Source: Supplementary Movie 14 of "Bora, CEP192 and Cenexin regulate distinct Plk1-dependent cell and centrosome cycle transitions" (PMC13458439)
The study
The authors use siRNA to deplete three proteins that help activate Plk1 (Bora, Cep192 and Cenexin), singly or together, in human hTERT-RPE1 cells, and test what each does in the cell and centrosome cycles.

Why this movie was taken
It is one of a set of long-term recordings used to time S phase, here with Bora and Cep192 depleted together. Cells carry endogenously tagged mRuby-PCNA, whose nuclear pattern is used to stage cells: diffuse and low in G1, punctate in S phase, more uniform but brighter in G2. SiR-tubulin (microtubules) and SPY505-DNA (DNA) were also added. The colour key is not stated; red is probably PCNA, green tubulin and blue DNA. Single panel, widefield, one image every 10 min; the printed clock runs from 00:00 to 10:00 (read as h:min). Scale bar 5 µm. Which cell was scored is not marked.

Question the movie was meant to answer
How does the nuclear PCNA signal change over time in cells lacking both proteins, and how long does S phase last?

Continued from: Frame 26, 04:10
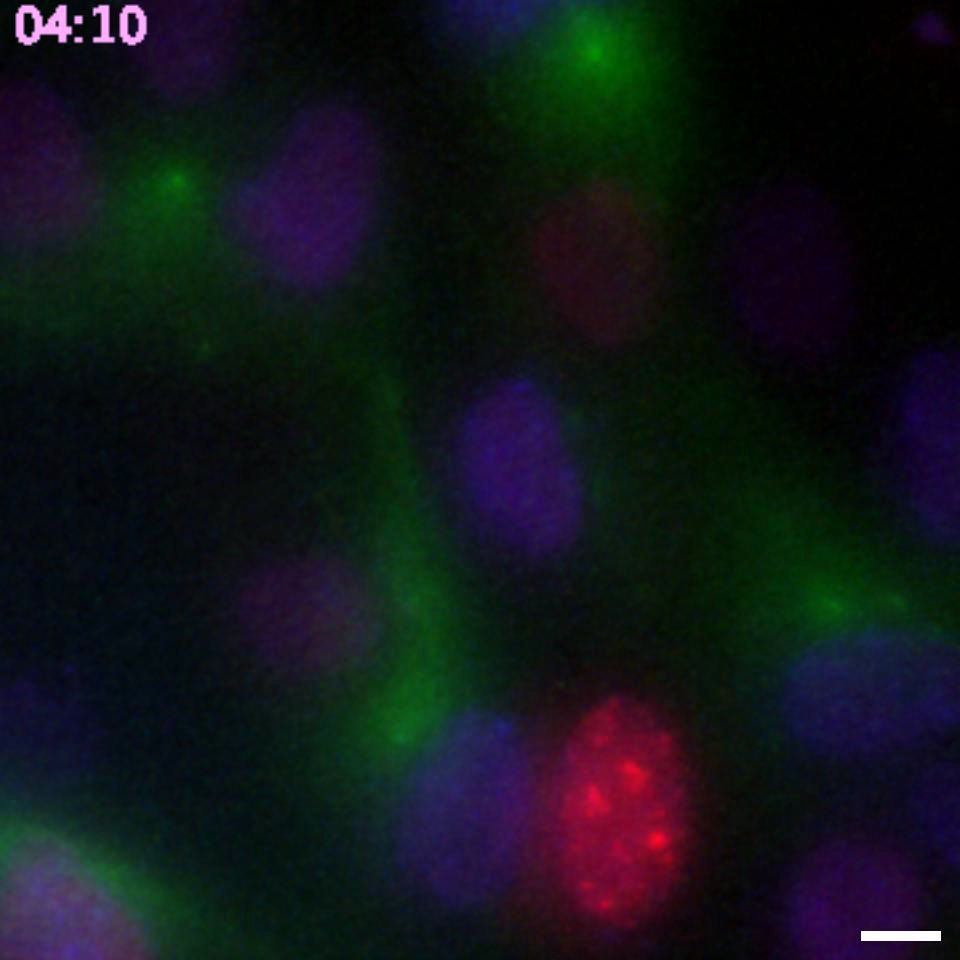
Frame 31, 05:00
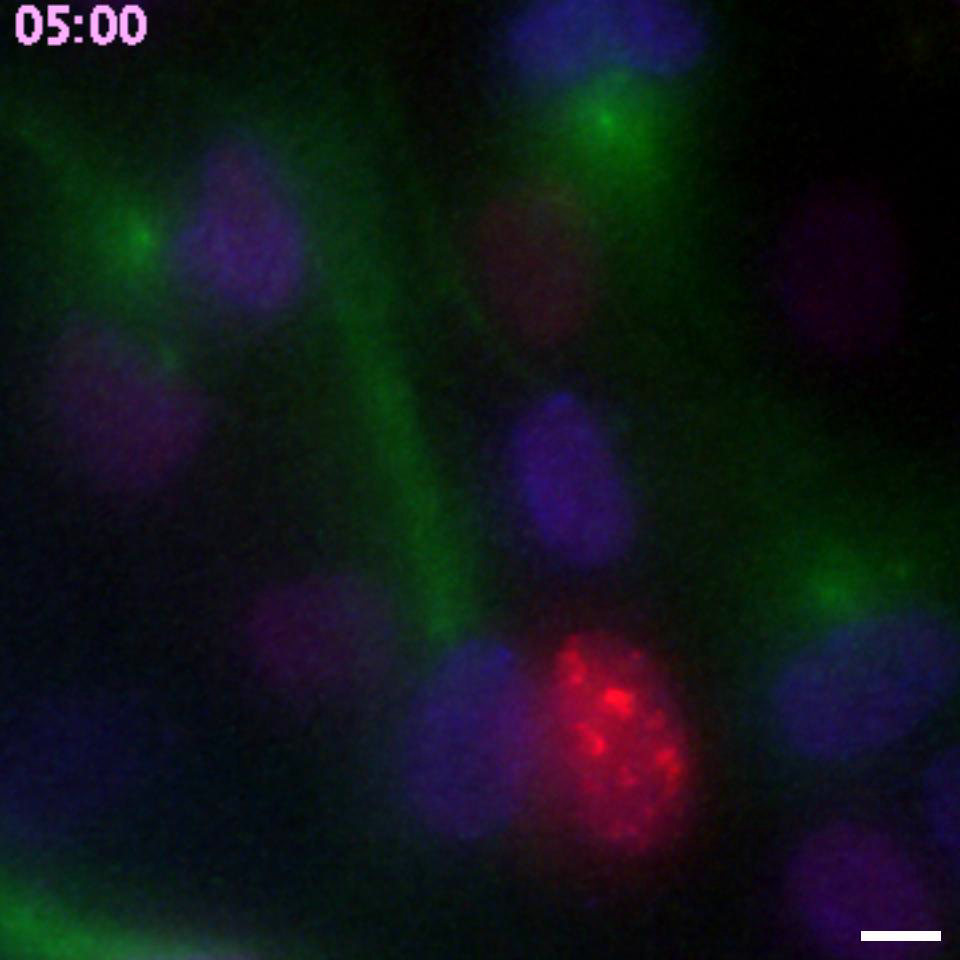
The PCNA-rich cell is still replicating clustered chromatin. The same few large PCNA clusters hold their relative positions for 50 minutes as the nucleus tilts and moves about 4–5 µm, mostly in the last ten minutes. They are therefore probably fixed heterochromatin blocks where neighbouring origins fire in turn. Small sites thin out toward the lower nuclear end, while clusters at the upper edge stay strong, though tilt could contribute. The focal phase now spans at least 5 h without an even G2 pattern. No other nucleus shows foci. The faintest nucleus, near the top right, now has slightly more PCNA than at the start, too little to stage it.

The adjacent low-PCNA cell lengthens and straightens its microtubule process. Its tubulin focus, no longer trailing, sits at the nuclear tip facing that process as the nucleus advances about 4 µm, so the cell has polarised. The right-hand cell's two foci remain about 4–5 µm apart. At the top, a DNA-bright, two-lobed nucleus follows its microtubule focus into view; it could be one indented nucleus or two overlapping nuclei.

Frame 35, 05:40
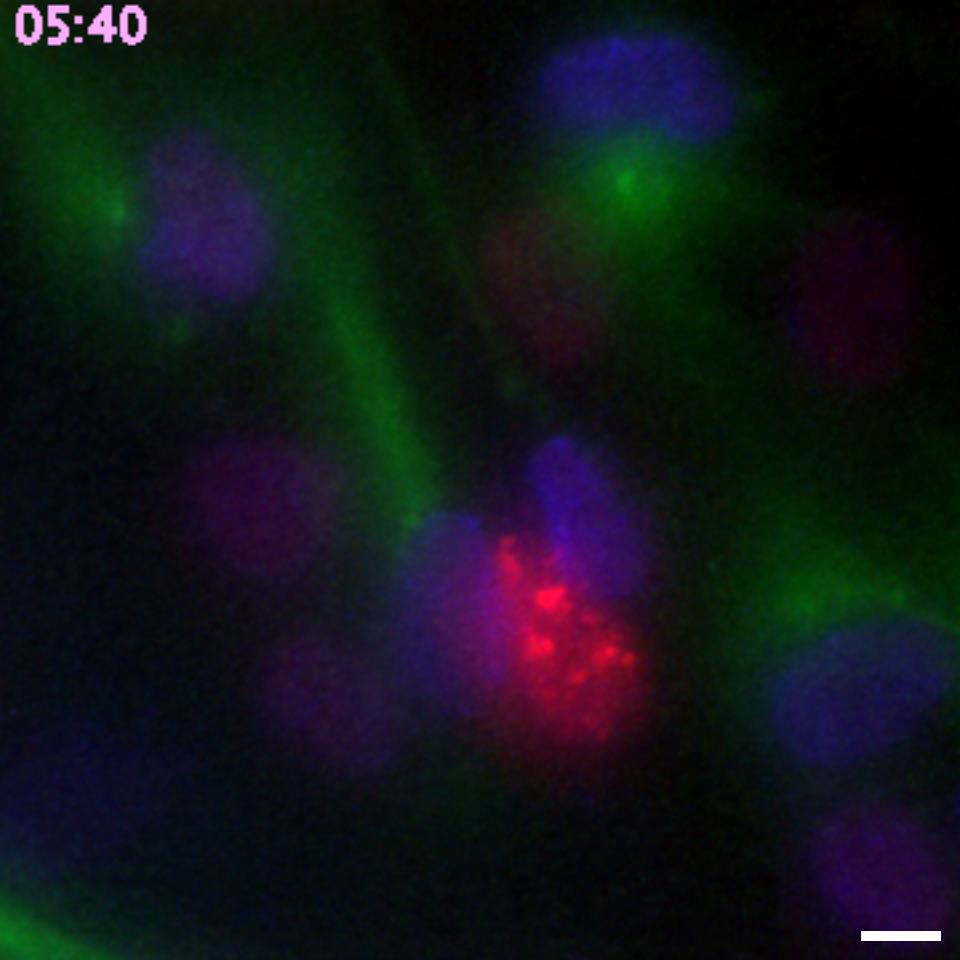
The PCNA-rich cell is still replicating. Its few large PCNA clusters keep their relative positions while the nucleus tilts and travels about 7 µm, nearly half of that in the last ten minutes, so they still fit fixed heterochromatin blocks rather than wandering aggregates. The focal phase now spans at least 5 h 40 min without an even G2 pattern. The adjacent low-PCNA nucleus advances about 8 µm toward its microtubule-rich process, probably pulled or pushed along the axis of the polarised cell. By 05:40 the PCNA-rich nucleus partly overlaps both this nucleus and the slender DNA-bright one above it; extra PCNA along the left neighbour is therefore probably overlap or out-of-focus light, not S-phase entry.

A second cell is changing its cycle state: the nucleus near the top right, almost devoid of PCNA at first, now carries about twice its early level with no gain in DNA stain, so it is probably making PCNA rather than only coming into focus. It shows no foci.

At the top, the two-lobed nucleus now appears to be one indented nucleus, resolving the earlier doubt. Its concavity faces the tubulin focus as both advance about 4 µm, consistent with a centrosome and its microtubules pressing on or pulling the nuclear envelope.

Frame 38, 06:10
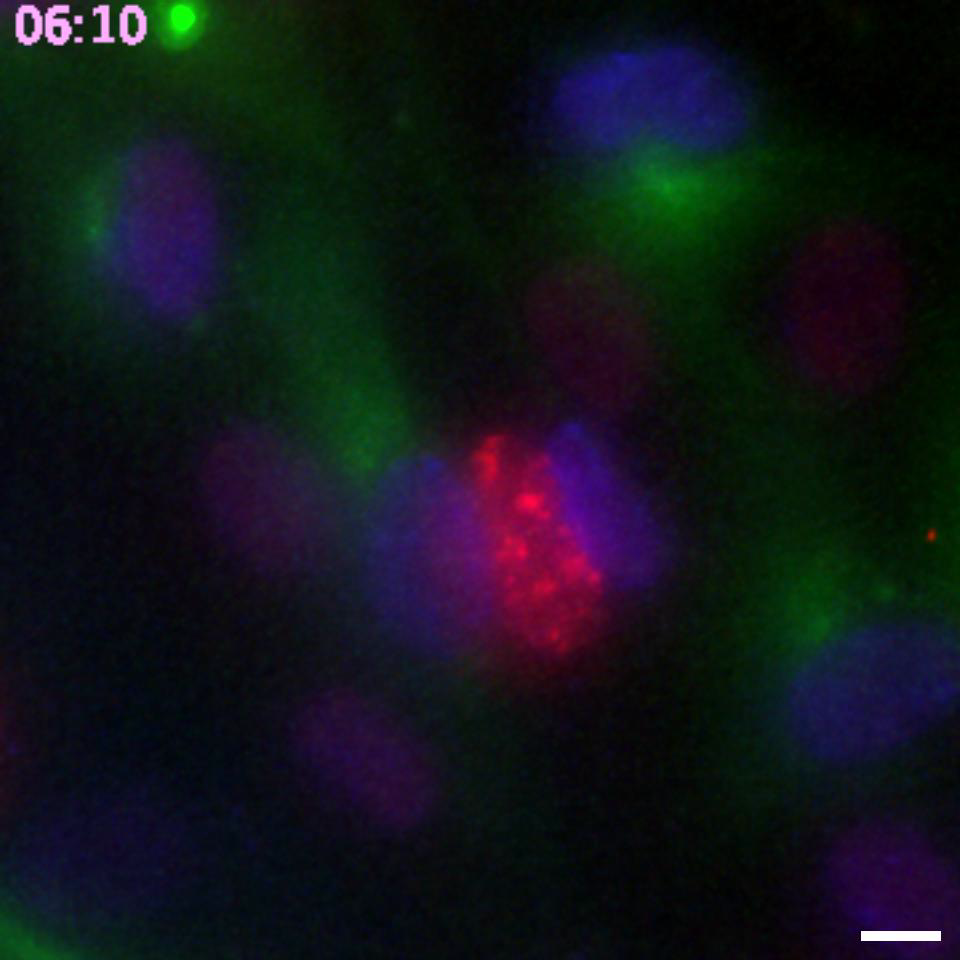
The PCNA-rich cell is still replicating, extending its focal phase to at least 6 h 10 min without an even G2 pattern. The largest PCNA clusters keep their relative order, with only modest changes in outline, so the same heterochromatin blocks remain active. Small foci are now clear at the lower nuclear end, so their thinning there earlier was at least partly tilt or focus, not completed replication. This nucleus moves about 4–5 µm between 05:40 and 05:50, then nearly stops between its two neighbours. The left neighbour moves about 3 µm the same way in that step while the slender nucleus barely shifts. The left neighbour's microtubule process becomes broader and fainter, through splaying or defocus.

The nucleus near the top right keeps gaining PCNA, now two to three times its starting level, while the central nucleus beside it slowly loses PCNA. Opposite trends in adjacent cells rule out a change in illumination; the first cell is probably moving out of a low-PCNA G1 or quiescent state.

The upper-left nucleus shifts about 2 µm toward its tubulin focus, consistent with continued nucleus–centrosome coupling. A compact, very bright tubulin body enters at the top edge by 06:10; without visible chromosomes, it cannot be called a spindle pole.

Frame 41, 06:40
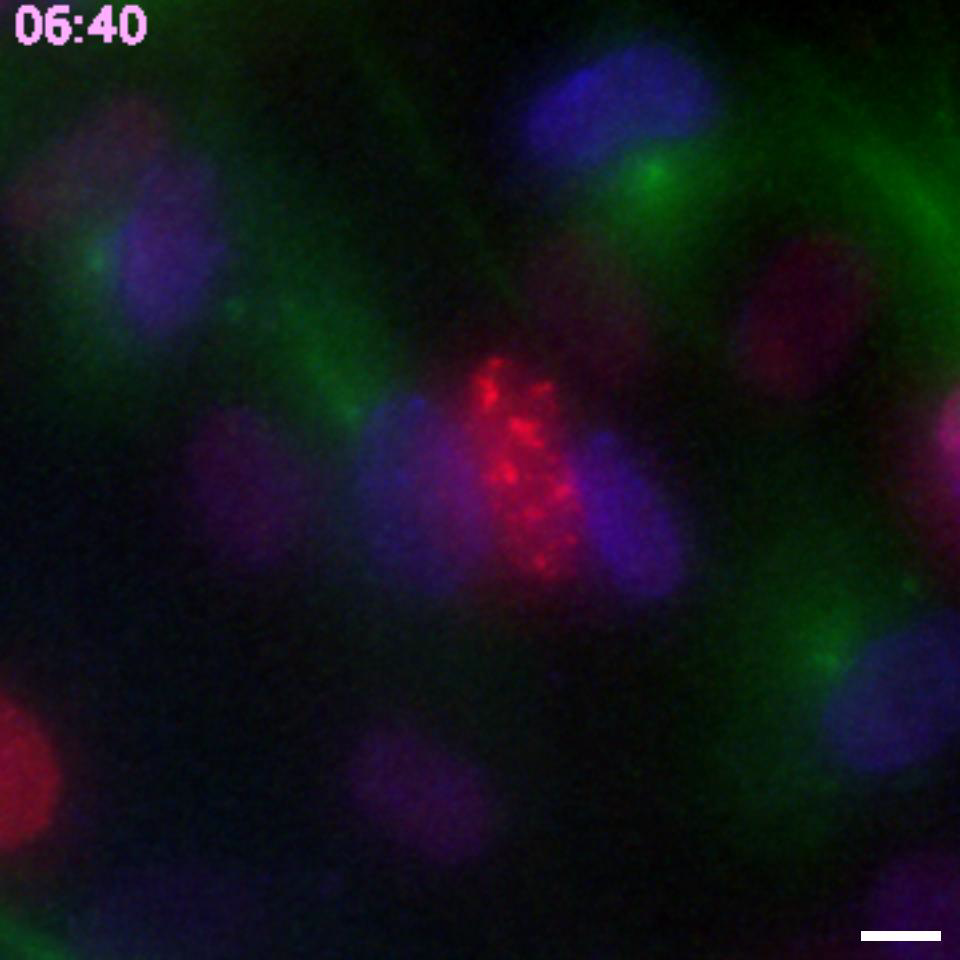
The PCNA-rich cell is still replicating, extending its focal phase to at least 6 h 40 min. Its major PCNA clusters keep their order along the nucleus but fluctuate in outline and brightness, and the large interior block is still bright, so its forks have probably not finished. This nucleus advances about 5 µm, mostly in two steps (06:10–06:20 and 06:30–06:40). The left neighbour moves about 4 µm the same way while the slender nucleus shifts slightly in the opposite direction, so the crowded nuclei still slide past each other. A small tubulin focus is sharp again at the left neighbour's leading tip, favouring defocus over splaying.

The nucleus near the top right continues to accumulate PCNA, now about three times its early level and still without foci. In RPE-1 cells, rising PCNA accompanies S-phase entry (PMC5464964), so this cell is probably approaching or starting S phase despite the depletions.

Two other PCNA-rich nuclei migrate into view at opposite edges. The left one is strikingly even and may be in G2, although defocus could hide foci; its S phase was not recorded. The bright tubulin body leaves without showing chromosomes.

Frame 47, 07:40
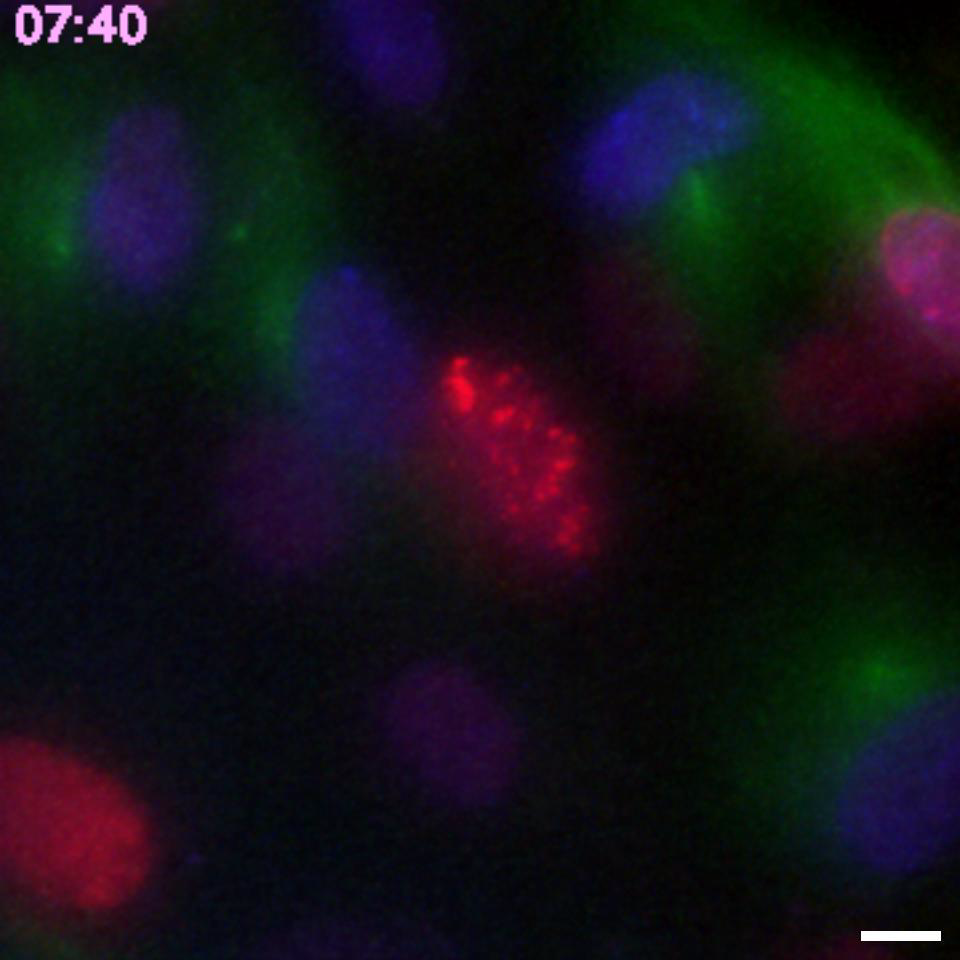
The PCNA-rich cell is still replicating and is now moving into late S phase, so its focal phase spans at least 7 h 40 min. From about 07:20 the broad clusters break into sharper, brighter foci over the nuclear pool. The largest cluster stays bright at the upper nuclear tip, while the interior block shrinks and one long edge is left with mostly diffuse PCNA. Some domains have probably finished, though nuclear tilt could contribute, and there is still no even G2 pattern.

The slender nucleus slips past it and travels about 33 µm, with its fastest step (about 10 µm) between 07:00 and 07:10; the replicating nucleus then tilts toward the space it leaves. The left neighbour advances about 9 µm toward its microtubule focus and loses its PCNA-rich margin as the nuclei separate, confirming that this was overlap.

The other PCNA-rich nucleus, at lower left, stays even for the whole hour, strengthening a G2 reading, with no visible mitotic condensation. The one at right now shows a few peripheral foci, so it is probably a second S-phase cell. The nucleus beside it, first nearly devoid of PCNA, has reached about four times its early level, without clear foci; light spilling from its bright neighbour may add a little.

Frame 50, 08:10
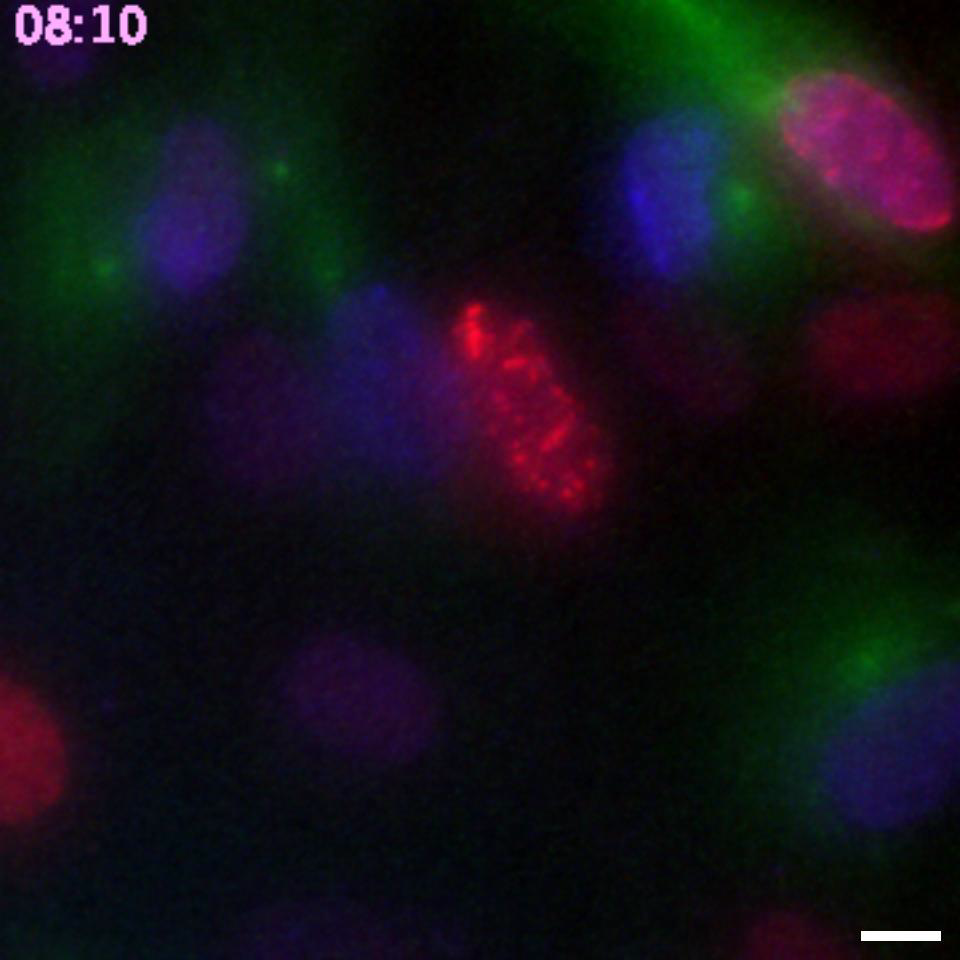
The PCNA-rich cell is in late S phase, extending its focal phase to at least 8 h 10 min. The large cluster at its upper tip stays bright, an elongated interior site remains, and small foci persist at the lower end. Forks are therefore probably still working through the last heterochromatin, and the even G2 pattern has not appeared. The left neighbour touches it again, so that neighbour's PCNA-tinged margin is overlap.

The second PCNA-rich cell migrates steadily, about 10 µm, and shows a PCNA-lined nuclear rim with scattered foci in every frame. This confirms S phase, and the peripheral pattern suggests mid S. The even nucleus just below it has reached roughly five times its early PCNA level, consistent with a cell entering the replicative part of its cycle, but no focus is distinct enough to mark the start of S.

Nearby, the indented nucleus swings upright while its tubulin focus moves only 2–3 µm and stays in the concavity. This supports nucleus–centrosome coupling, probably through motors and microtubules.

The even, presumed G2 nucleus crawls partly out of view without visible mitotic condensation.

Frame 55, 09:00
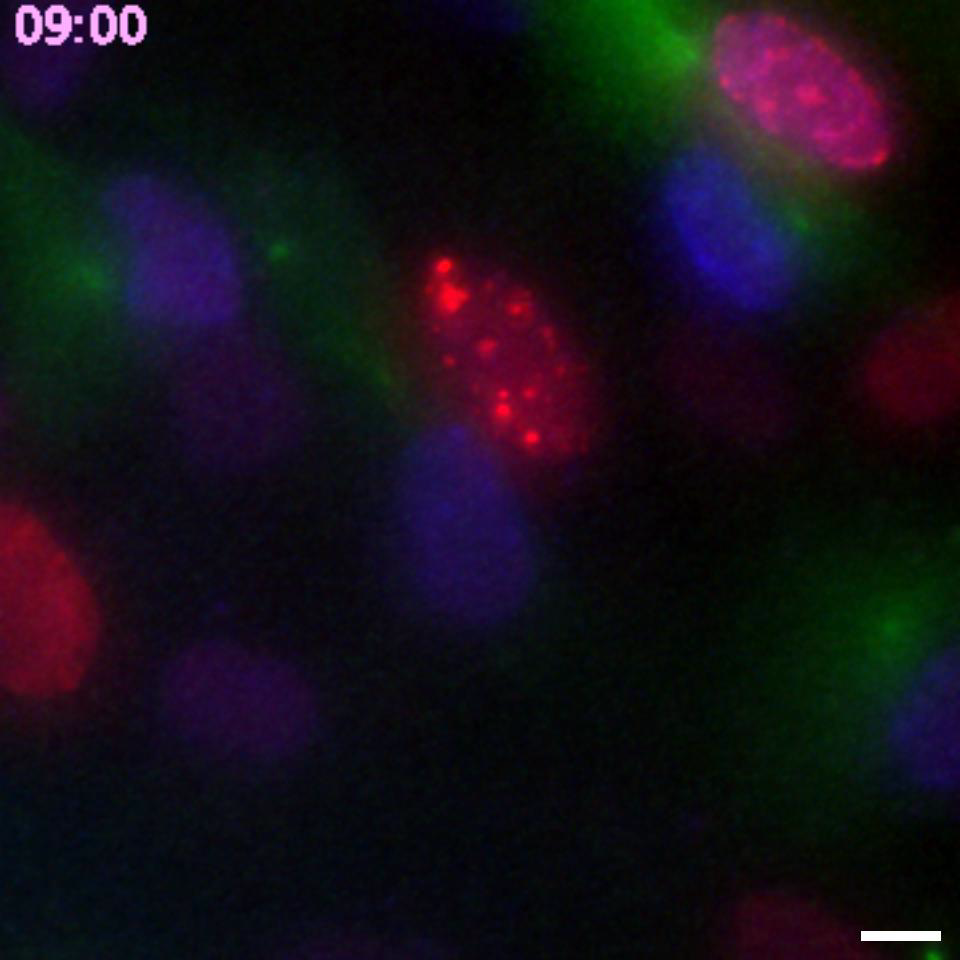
The PCNA-rich cell is now in very late S phase, probably copying its last heterochromatin. Between 08:10 and 09:00 its elongated, crowded PCNA sites resolve into fewer, rounder foci over a diffuse nuclear pool, as expected when most forks finish and release their clamps. Bright foci at the upper tip and others toward the lower end show that replication continues. The focal phase is at least 9 h, still without an even G2 pattern.

The second PCNA-rich cell keeps its labelled rim but gains larger interior foci, clearest from 08:40. It is probably advancing through mid S, perhaps replicating perinucleolar chromatin, although focus could contribute. The nucleus below it holds its raised, even PCNA, five to six times its early level, without clear foci.

The left neighbour slides about 10 µm past the replicating nucleus, leaving faint microtubules behind it, so its nucleus no longer moves toward its microtubule focus.

The presumed G2 nucleus crawls back into view and stays even and uncondensed, with no sign of mitotic entry.

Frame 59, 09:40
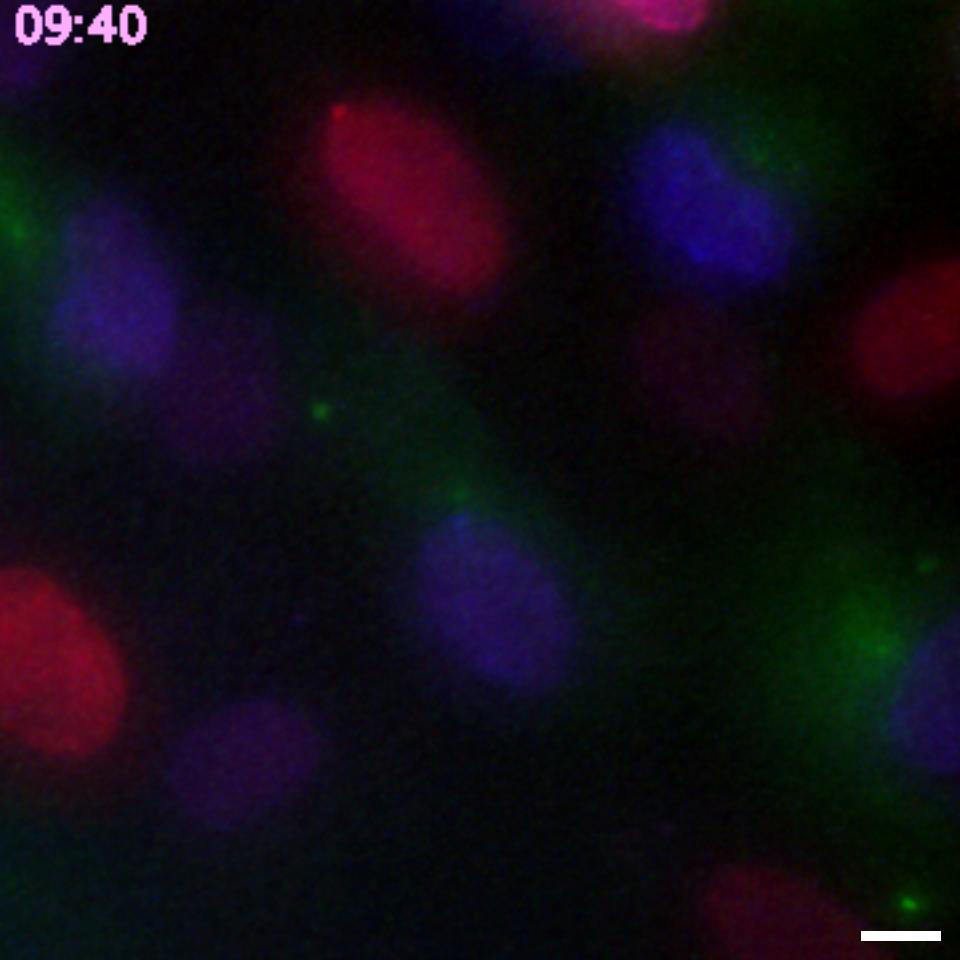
The PCNA-rich cell is finishing DNA replication and passing from S phase into G2. Its PCNA foci are still numerous at 09:10, thin out by 09:20, and by 09:30 are reduced to one bright site at the upper nuclear tip and a few faint interior ones. By 09:40 only a tiny tip focus remains over a smooth nuclear pool, as expected when the last forks finish and release their clamps. Total nuclear PCNA falls by about a quarter as the foci vanish, so the evenness comes from loss of bound clamps rather than from a brighter pool. The stepwise loss, with one focus still visible, argues against defocus alone. Foci have lasted about 9 h 40 min, counting the fine ones at 00:00. Replication can therefore reach completion despite the depletions.

The nucleus meanwhile migrates about 12 µm away from its left neighbour, which moves the opposite way. The presumed G2 nucleus has stayed even and uncondensed for about three hours, too short to call a mitotic-entry delay. The second S-phase cell leaves view still labelled with foci. The nucleus that has been gaining PCNA stays high and even.

